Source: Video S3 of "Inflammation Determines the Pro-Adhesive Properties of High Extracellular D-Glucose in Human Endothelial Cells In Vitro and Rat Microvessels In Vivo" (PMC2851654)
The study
The authors ask how high extracellular D-glucose and the pro-inflammatory cytokine IL-1β, alone or combined, affect adhesion molecules and leukocyte-endothelial interactions in human umbilical vein endothelial cells (HUVEC) and in rat microvessels.

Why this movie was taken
It is one of four flow-chamber conditions (5.5 or 22 mmol/L D-glucose, each with or without IL-1β). Here a confluent HUVEC monolayer on a glass coverslip was kept for 18 h in 5.5 mmol/L D-glucose with IL-1β (5 ng/mL). HL60 leukocytes (1.5 million cells/mL) were then drawn across it in a parallel plate chamber at 37°C, 0.26 mL/min, shear stress 0.5 dynes/cm2. Single panel, phase contrast, x200, no fluorescent marker. The text at top and bottom is a video codec watermark. No clock or scale bar. The methods say fields were recorded for 10 s each during a 2 min perfusion; the first and last frames seem to show different areas, so whether this is one continuous field is unsure. The condition comes from the caption and file number, not from a label in the frames.

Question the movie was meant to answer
How do the perfused leukocytes behave over an endothelial monolayer treated this way, and do any of them attach?

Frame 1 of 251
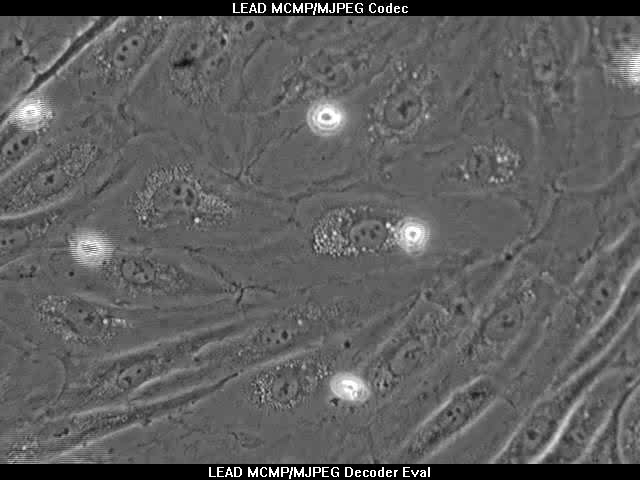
The endothelium forms the floor of this artificial vessel: a HUVEC sheet of flat, spread cells with a few narrow, elongated ones, whose oval nuclei, prominent nucleoli and granule-rich perinuclear cytoplasm are visible. Thin cell borders meet without obvious large gaps, so 18 h of IL-1β has left the layer largely intact here. In other work, resting endothelium captures few leukocytes, whereas IL-1β acts through NF-κB to induce E-selectin, VCAM-1 and ICAM-1. Selectin bonds form and break quickly, letting leukocytes tether and roll under shear; integrins such as VLA-4, binding VCAM-1, can then hold them firmly. Timing matters: in static HUVEC given IL-1β, E-selectin peaks at about 4 h and is close to baseline by 16 h, with a small rebound at 24 h (PMC3286450), and VLA-4 can itself support tethering and rolling on VCAM-1 (PMC3410440). None of these molecules is labelled here, so the experiment reads them out through HL60 behaviour at 0.5 dynes/cm², with glucose kept at normal levels.

Several round, phase-bright HL60 cells already lie over the monolayer. One in the upper centre and an oval one lower down look sharp, suggesting slow or arrested cells, perhaps already tethered. Others, including those at the left and right edges, are combed by interlacing, which indicates movement between video fields; a faint streaked smear at the lower left is probably a faster cell. Bright, rounded bodies suggest little spreading, but one frame cannot separate rolling from firm adhesion.

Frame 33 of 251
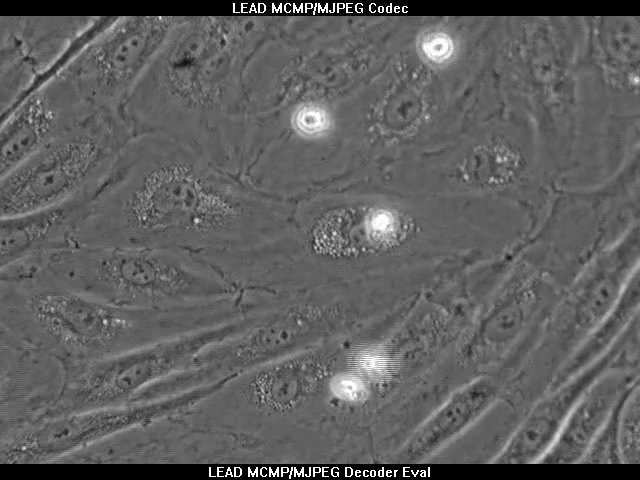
The cytokine-treated endothelium is now catching HL60 cells out of the flow and holding them to different degrees. One cell enters fast from the upstream side (the stream runs right to left), then brakes abruptly over the upper monolayer and creeps on in uneven steps. That stop-and-go motion is what a capture looks like, as bonds form at the front of the contact and break at the rear. A neighbour beside it sweeps past and leaves, so contact does not guarantee capture.

The sharp upper-centre cell proves to be a slow roller, not arrested. The cell over the granular endothelial cell also rolls, moving nearly one diameter across its nucleus, while freely passing cells cover several diameters in a fraction of that interval. E-selectin binding glycoprotein ligands such as PSGL-1 on HL60 cells could support this, but so could VLA-4 binding VCAM-1, since E-selectin may be low after 18 h of IL-1β; none of them is labelled.

The oval cell stays fixed even as another passes close by, consistent with firm adhesion, perhaps through VLA-4 and VCAM-1.

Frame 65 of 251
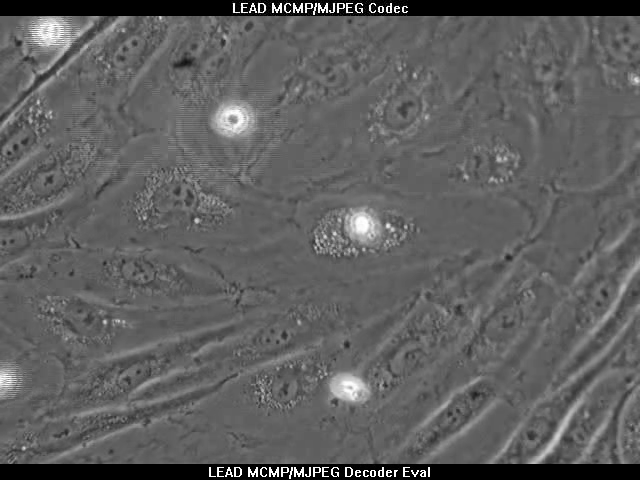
The endothelium's hold on HL60 cells proves reversible. The cell caught over the upper monolayer barely moves at first, then breaks free and is swept downstream to the far edge. It quickly reaches the speed of unattached cells skimming the layer, so its last tethers have probably all failed. In other systems, selectin bonds last only a fraction of a second, so a cell stays on only while new bonds replace those that break.

The upper-centre cell shows the other outcome. It nearly pauses, lurches forward, then slows again, advancing about two diameters without being lost, as if bonds gave way and new ones braked it. The cell over the granular endothelial cell creeps only about half a diameter, mostly late on. Local ligand density or contact area may explain the difference.

The oval cell still does not move, strengthening the case for firm adhesion. Another HL60 cell passes right beside it without attaching, and blurrier, faster cells are probably higher in the flow, beyond reach of the endothelium.

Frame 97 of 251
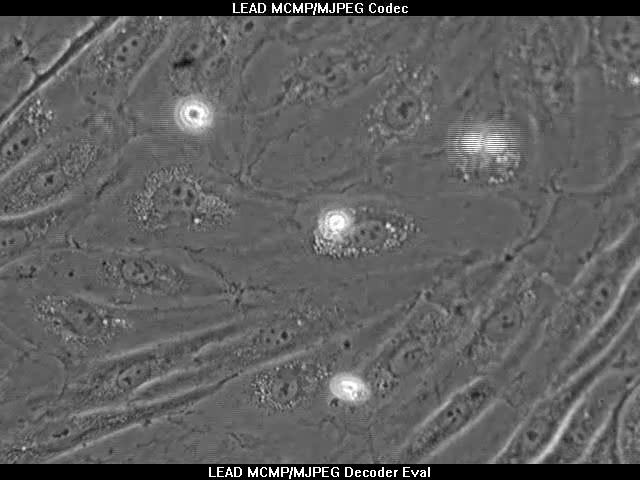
The endothelium keeps both rollers through this interval, but they roll differently. The upper-centre HL60 cell almost stalls at first, then glides forward about one diameter without breaking away. The cell over the granular endothelial cell creeps steadily by about three-quarters of a diameter, uncovering the nucleus beneath it. Bond turnover at the rear of its contact is probably better matched by new bonds at the front, whereas the other cell pauses until a load-bearing cluster gives way.

What appears to be one free cell crosses nearly the whole field, passing beside the creeping roller without slowing. It moves roughly 40 times faster than the rollers, so they are clearly braked by adhesion. The roller is not dislodged, and the passing cell is not captured. A blurrier cell travels faster still, its two interlaced images lying farther apart, which supports the idea that it is higher in the flow.

The oval cell remains fixed, still consistent with firm adhesion.

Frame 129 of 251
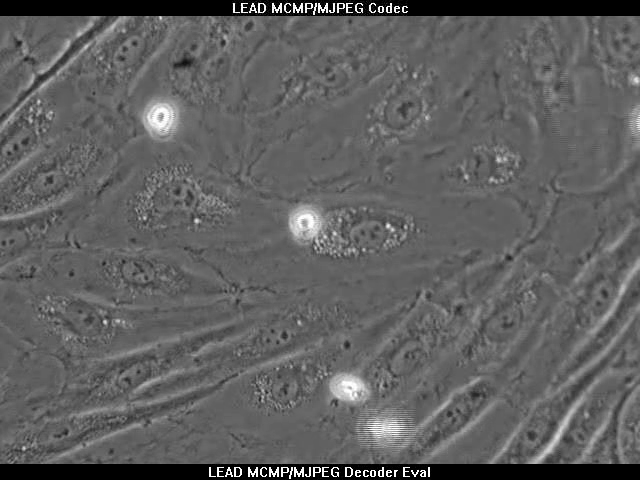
The endothelium still holds both rolling HL60 cells, and over this interval their average speeds converge at roughly one cell diameter each. The upper-centre cell creeps, makes one quick lurch midway, then slows again, which fits a load-bearing group of bonds failing and new bonds braking the cell. The dark centre of its image changes shape as it goes, possibly because the cell is turning.

The steadier roller moves off the granule-rich perinuclear zone onto thinner cytoplasm and makes its largest advance at the end. Its slower pace earlier was therefore probably local or a matter of chance, not a fixed property of that cell. Surface height or ligand density could differ between these regions, but neither is measured.

Free cells pass close to the upper-centre roller and the oval cell without dislodging either, and none is caught. One covers about six diameters in a sixth of the interval. The oval cell has not moved, so its arrest now outlasts several rolling steps of its neighbours.

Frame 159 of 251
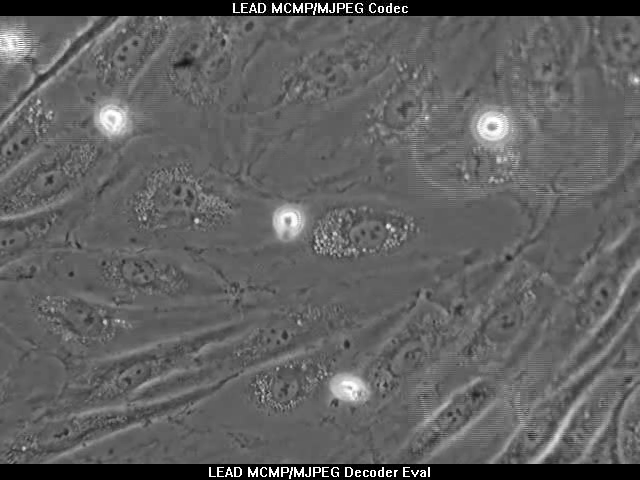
The endothelium brakes another HL60 cell, so it now holds three rollers. The newcomer creeps in from the upstream edge, already slow and probably tethered before it came into view, then lurches about two diameters at well over half the speed of a free cell. Its next steps shrink progressively until it crawls beside a granule-rich perinuclear zone. Such slowing under constant flow fits new bonds sharing the load after a tether failed, through selectins or VLA-4. Mere drag near the wall explains it poorly, because the same cell was almost stationary just before the lurch.

A neighbour crosses the upper monolayer at nearly constant speed without being caught, showing how selective capture is even nearby.

The most downstream roller advances a little over one diameter, faster early than late, while the central one gains only about half a diameter and almost stalls. Having left the granular zone, the central cell has slowed again, so thinner cytoplasm does not consistently speed rolling. The oval cell remains firmly held.

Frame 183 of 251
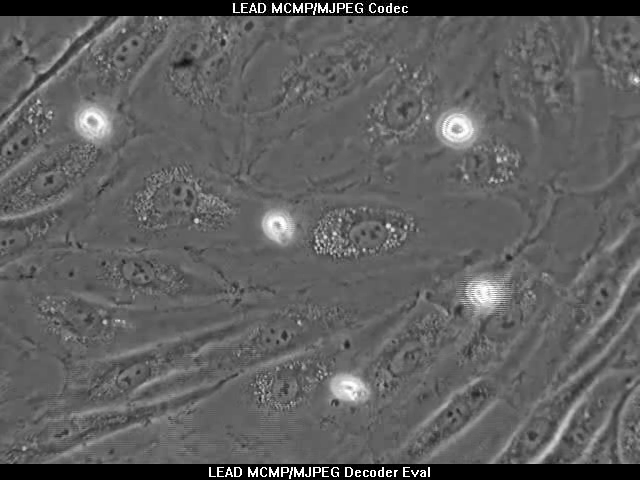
The endothelium keeps all three rolling HL60 cells, each on its own timetable. The most upstream roller moves about one diameter past the granule-rich zone, mostly early, slows to a crawl, then steps again at the end. The central cell nearly stalls, then makes a small late step, about a third of a diameter in all. The downstream cell makes its quickest advance midway and then stalls. A pulse in the flow should move them together, so these unsynchronised steps better fit bonds failing and reforming under each cell separately.

The unattached cells now show a graded range of speeds. A defocused, ring-like cell travels fastest, another crosses the upper monolayer more slowly, and a sharper late arrival moves at under half that second cell's speed. This fits flow slowing toward the endothelium. The late arrival is probably close enough to touch, but it still far outpaces the rollers, so it has not been captured. The oval cell remains fixed.

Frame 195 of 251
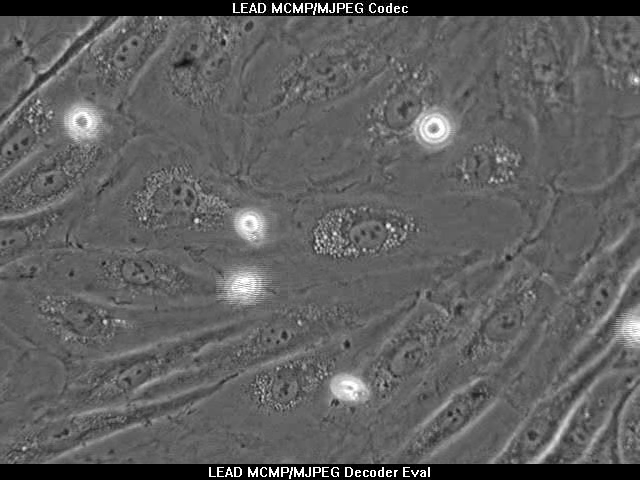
The endothelium lets a near-surface HL60 cell pass uncaught while still braking three others. The late arrival noted before crosses about six to seven diameters without sustained slowing and draws level with the central roller. It moves roughly 8 to 25 times faster than the rollers, so even a cell travelling low in the flow, where bonding is probably possible, does not always gain a lasting tether.

The rollers remain out of step. The most upstream cell starts slowly, speeds up midway and eases again, gaining a little over half a diameter. The central cell moves early, nearly stalls, then advances again, about four-fifths of a diameter in all. The downstream cell is almost stationary until a small late step, still consistent with separate bond turnover under each cell.

A small bulge persists on the central cell's rear flank. It could be a bleb or a pulled-out patch of membrane, but a tether cannot be resolved here. The oval cell stays fixed.

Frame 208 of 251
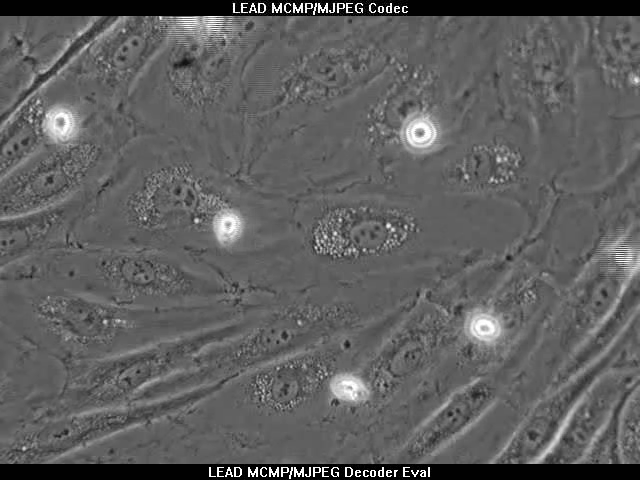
The endothelium captures another HL60 cell directly out of the flow. This cell enters at the upstream edge, slows early to a little over half the speed of a nearby free cell, holds that pace, then brakes abruptly beside a granule-bearing perinuclear zone. After crossing about four diameters it barely moves, while fluid still carries other cells past. The early slowing could be weak, brief contacts or sinking toward the wall. The sudden stop needs load-bearing bonds, whether selectin or VLA-4. It is too soon to say whether it will roll or stay arrested.

The free cell beside the central roller leaves without slowing, and very defocused cells race by higher in the flow.

The central and downstream rollers each gain about two-thirds of a diameter, and both step early and again at the end; the upstream one gains under half. That partial coincidence may be chance or a small flow fluctuation, so it weakens the earlier argument for wholly independent steps. The oval cell remains fixed.

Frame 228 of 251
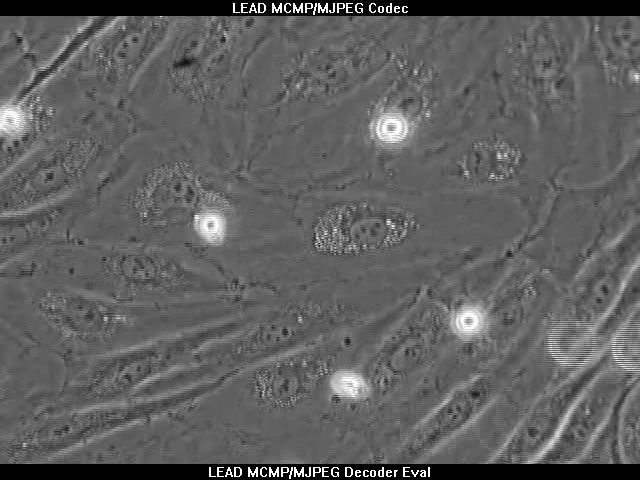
The endothelium has captured the newest HL60 cell as a slow roller: after its abrupt stop, it first holds still, then creeps about half a diameter before almost pausing again. The sudden brake therefore was not firm arrest, and renewed short-lived bonds, through selectins or low-affinity VLA-4, fit this behaviour better.

Four cells now roll, at different paces. The most downstream one covers about one and a half diameters to the edge, still lurching late, while the upstream one gains nearly a diameter early and then crawls. The central cell gains about half, stepping mainly at the start and the end. This divergence again favours bond turnover under each cell over a shared flow pulse.

Three free cells sweep across, one skimming past the central roller, at roughly 20 to 90 times the rollers' speeds; none is caught and no roller is dislodged. The oval cell stays fixed to the endothelium, its slight final shift matching that of the whole field.

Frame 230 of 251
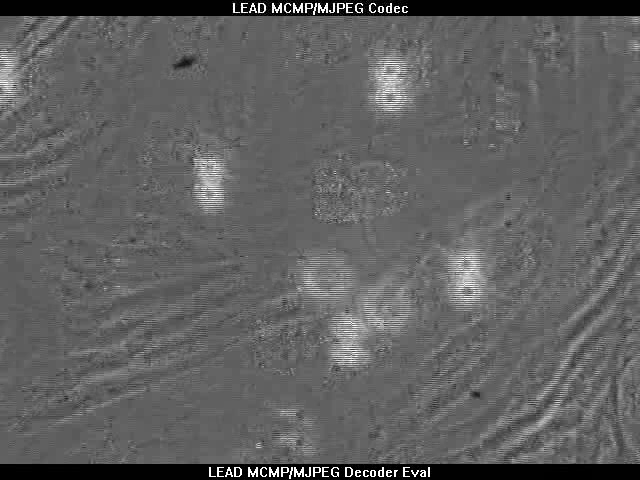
The endothelium carries its bound HL60 cells along as the recording is moved to another field. Nuclei, granules and all five visible adherent cells, the four rollers and the oval cell, shift together across the flow axis, while a dark speck, probably dirt in the optics, stays put. The leukocytes' paired images come from interlacing during this shift, not from division or stretching. Relative to the endothelium beneath, none clearly rolls, but three frames are too brief to call the rollers arrested.

One defocused, ring-like cell behaves oppositely: it sweeps downstream by a little over three diameters per frame, and its two images, half that distance apart, are the same cell caught in successive video fields. That is the speed expected of an unbound cell well up in the flow. It overlaps the image of the newest roller without displacing it, so it probably passes above, beyond bonding reach.

A small, irregular refractile patch comes into view on the incoming endothelium and moves with it. It lacks the round, bright ring of an HL60 cell, so it is more likely debris or granules than another bound leukocyte. The slight final shift in the previous note was probably the start of this field change.

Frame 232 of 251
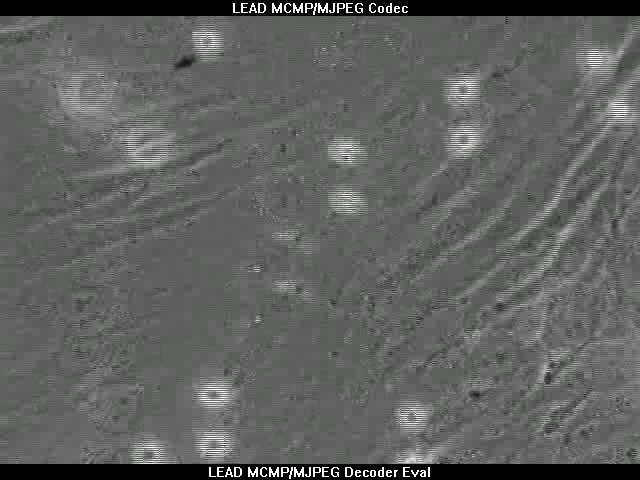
The endothelium proves to hold HL60 cells beyond the first field too. As the stage moves faster across the flow axis, three new round cells enter on the incoming part of the monolayer. Two show vertically paired images matching the endothelium's shift, so they are slow or held, probably by the same induced ligands. The third is too cut off to judge, and rolling cannot be told from arrest here. The fixed oval cell and two rollers stay with the endothelium beneath them, while the other two rollers leave view with the field rather than by detaching.

The single defocused, ring-like cell keeps streaming just over three diameters per frame toward the downstream edge. A sharper cell at the upstream edge has images offset along the flow as well, at under half its speed, so it is probably unbound near the surface.

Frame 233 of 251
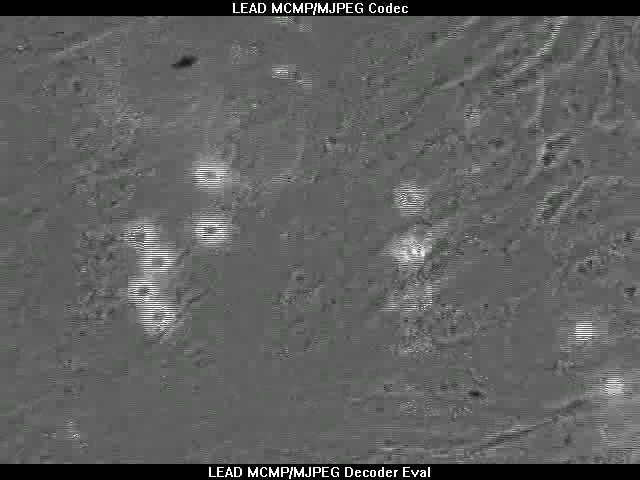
The endothelium of this next area holds at least four HL60 cells, so the adhesion is not confined to the first field. Two lie nearly touching, their four images being just two cells doubled by interlacing. The cell previously too cut off to judge is one of this pair, and its images now match the endothelium's shift closely enough to call it held or slow. Any slip downstream is at most about a tenth of a diameter, which rolling could give, but field motion and a probably skipped frame make that uncertain. The pair may share a ligand-rich patch, have arrived as a clump, or one cell may have helped catch the other; their arrival was not seen.

The other two cells stay in register with the layer. By contrast, another cell at the upstream edge has images offset along the flow by most of a diameter, so it is unbound. The oval cell and remaining rollers have left with the field, not by detaching.

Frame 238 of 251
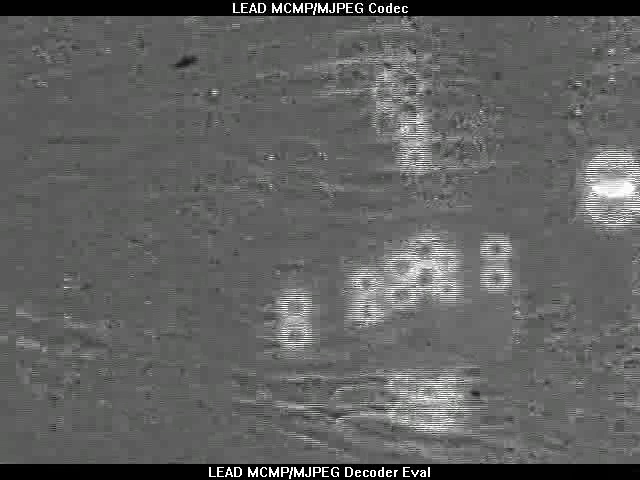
The endothelium holds a dense local group of HL60 cells in the newly exposed area, so adhesion here is patchy as well as widespread. About six cells, several nearly touching, enter with the moving monolayer; interlacing doubles each one. Over their two visible frames they keep the same arrangement and stay in register with the endothelium, so they are held or slow, though slow rolling would be missed. Clustering could reflect a ligand-rich patch, arrival as a clump or capture by cells already attached; none of these was seen.

A single HL60 cell enters ahead of them, beside a round granular patch on the layer. It travels with the field but seems to slip downstream by roughly a fifth of a diameter, so it may be rolling. A much larger refractile body at the upstream edge also moves with the monolayer. It may be a rounded endothelial cell or a bubble, so I would not count it as HL60.

The sharper cell called unbound proves so, sweeping steadily downstream by about two diameters per frame. A defocused cell moves over twice as fast, again fitting faster flow farther from the endothelium. The earlier pair stays almost in register before leaving view, adding no clear evidence of rolling.

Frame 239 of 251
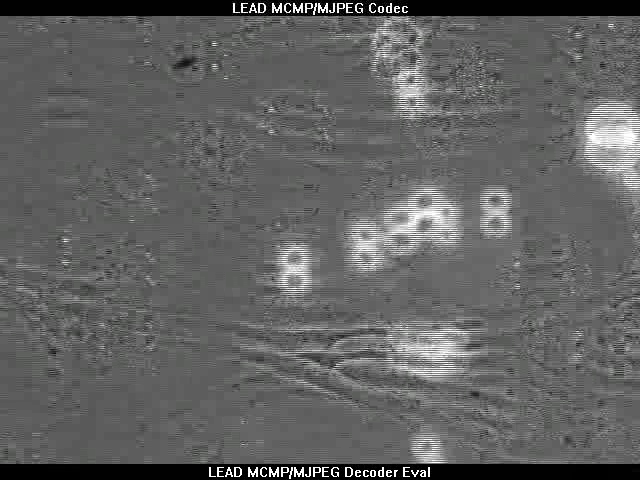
The endothelium keeps its hold on the whole local group of HL60 cells as the field keeps moving. All six shift together by about one and a half cell diameters across the flow, with no measurable slip downstream and the same spacing between them, whereas unbound cells near the surface have been covering from about half a diameter to two diameters along the flow in a single frame. That strengthens the case for adhesion, but at the earlier rolling pace a cell would gain only about a thirtieth of a diameter per frame, so rolling and arrest still cannot be separated.

Another round HL60-like cell enters on the newly exposed monolayer; a single, cut-off view cannot show whether it is bound. Narrow, tapering endothelial borders beside a bright, raised-looking region suggest elongated or partly rounded endothelial cells, so the layer is probably not uniform. The large refractile body also stays with the monolayer, though its identity remains unclear.

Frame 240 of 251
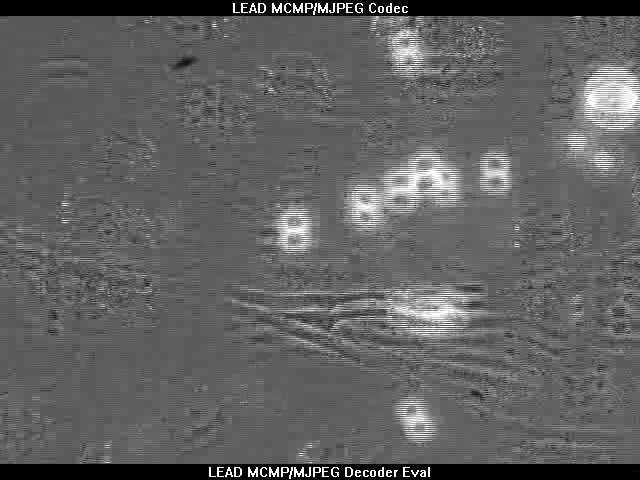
The endothelium keeps its cluster of six HL60 cells, but the newcomer seen on the upstream side of the last frame turns out not to be firmly held. As the field shifts, the six move in register with endothelial granules and the bright, raised region. The newcomer instead drifts downstream by about half a diameter in one frame, its paired images offset along the flow as well. That is roughly 15 times the earlier rolling pace yet below most free cells, and close to the earlier near-surface cell that passed uncaught. It is probably skimming the layer, though brief, weak contacts could also slow it.

A defocused cell emerges from beside the large refractile body and travels about one and a half diameters per frame, so its two images show one unbound cell higher in the flow. The body itself stays with the monolayer. The HL60 cell beside the granular patch slips by about a tenth of a diameter, little in one frame but in the same direction as before, which fits rolling.

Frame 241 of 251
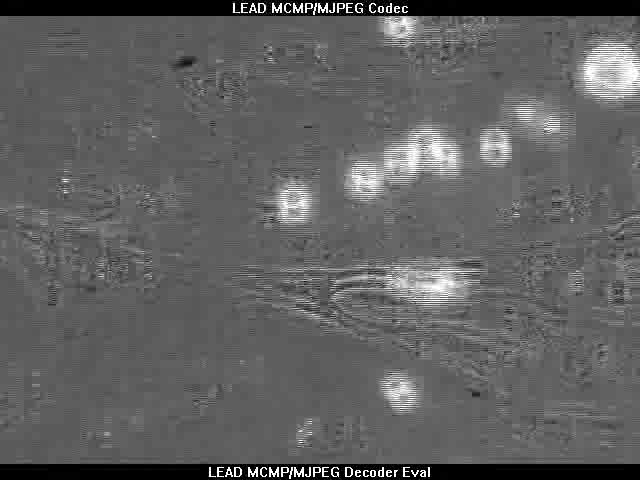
The endothelium keeps its six clustered HL60 cells bound, while the single cell beside the granular patch looks increasingly loose. The six move with the raised endothelial region and the large refractile body, with no measurable downstream slip. Their doubled images close up as the field shift slows, which confirms that each pair is one cell.

The cell beside the granular patch slips by about a fifth of a diameter in one frame, roughly five times the earlier average rolling pace and faster than its own steps just before. It is clipped by the field edge, but the successive slips in one direction argue against firm arrest. It may be lurching between bonds or rolling quickly, or only skimming the layer, though it is still slower than the newcomer.

The newcomer drifts nearly another half diameter at almost the same pace. Such steadiness fits a cell carried close to the surface better than repeated braking by bonds. The defocused cell travels about one and a half diameters toward the cluster's upstream end, unbound and probably higher in the flow.

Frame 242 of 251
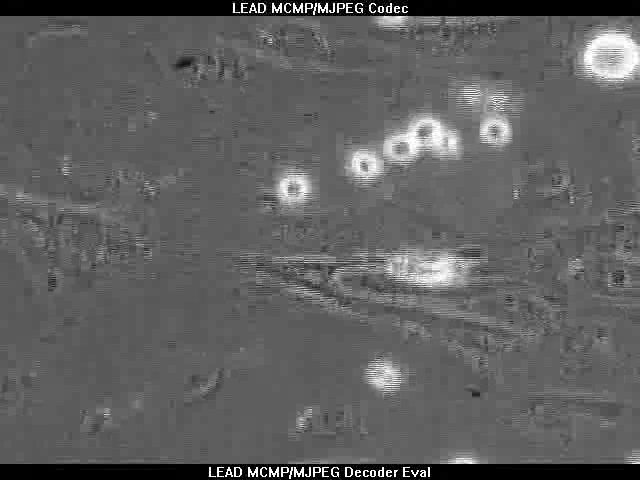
The endothelium still holds all six clustered HL60 cells, and they now resolve as single, phase-bright rings because the field shift has nearly stopped within this frame. They move together with the raised endothelial region, with no measurable slip downstream. Their round outlines show no obvious spreading, which fits selectin-supported rolling or early integrin arrest, but one frame cannot separate the two. The middle cells touch or overlap, so adhesion between leukocytes could help hold the group.

Flow continues past them: the defocused cell advances about one and a half diameters, its two images still offset along the stream, and passes beside the most upstream bound cell without slowing much or dislodging it. The newcomer drifts another half diameter, again favouring near-surface transport over repeated braking. The cell by the granular patch, now mostly out of view, seems to slip another quarter diameter, supporting its looser status. Two more bright bodies enter with the new monolayer, too cut off to judge.

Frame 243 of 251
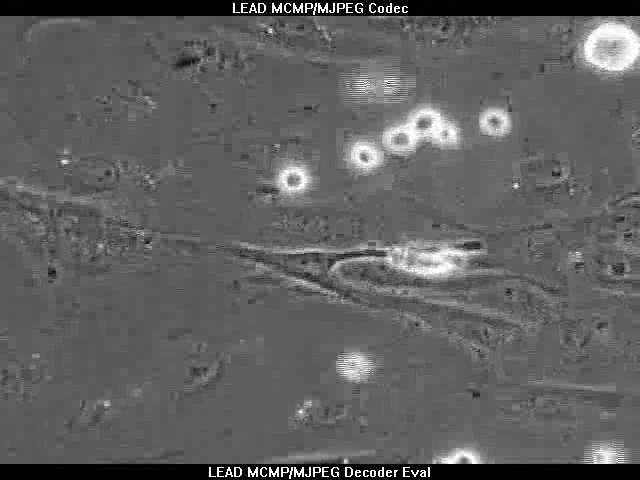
The endothelium keeps all six clustered HL60 cells in place while the stream clearly runs on past them. They shift with the tapering endothelial borders beneath, with the same spacing and no measurable slip downstream. Over the same interval the defocused cell is swept over three diameters along the cluster's flank, and the skimming newcomer drifts most of a diameter. Both cover about twice their earlier step, yet the defocused cell's paired images are no farther apart, so a frame was probably skipped and the flow did not speed up. The cluster's hold therefore probably spans a longer gap, though still too short to separate slow rolling from arrest.

Of the two bodies just entering, one moves with the monolayer and is probably held, while the other shifts downstream by nearly a diameter and is probably unbound.

The bright region now resolves as a thick, refractile part of a narrow endothelial cell, probably raised or partly retracted, yet the cluster sits on the flatter layer beside it.

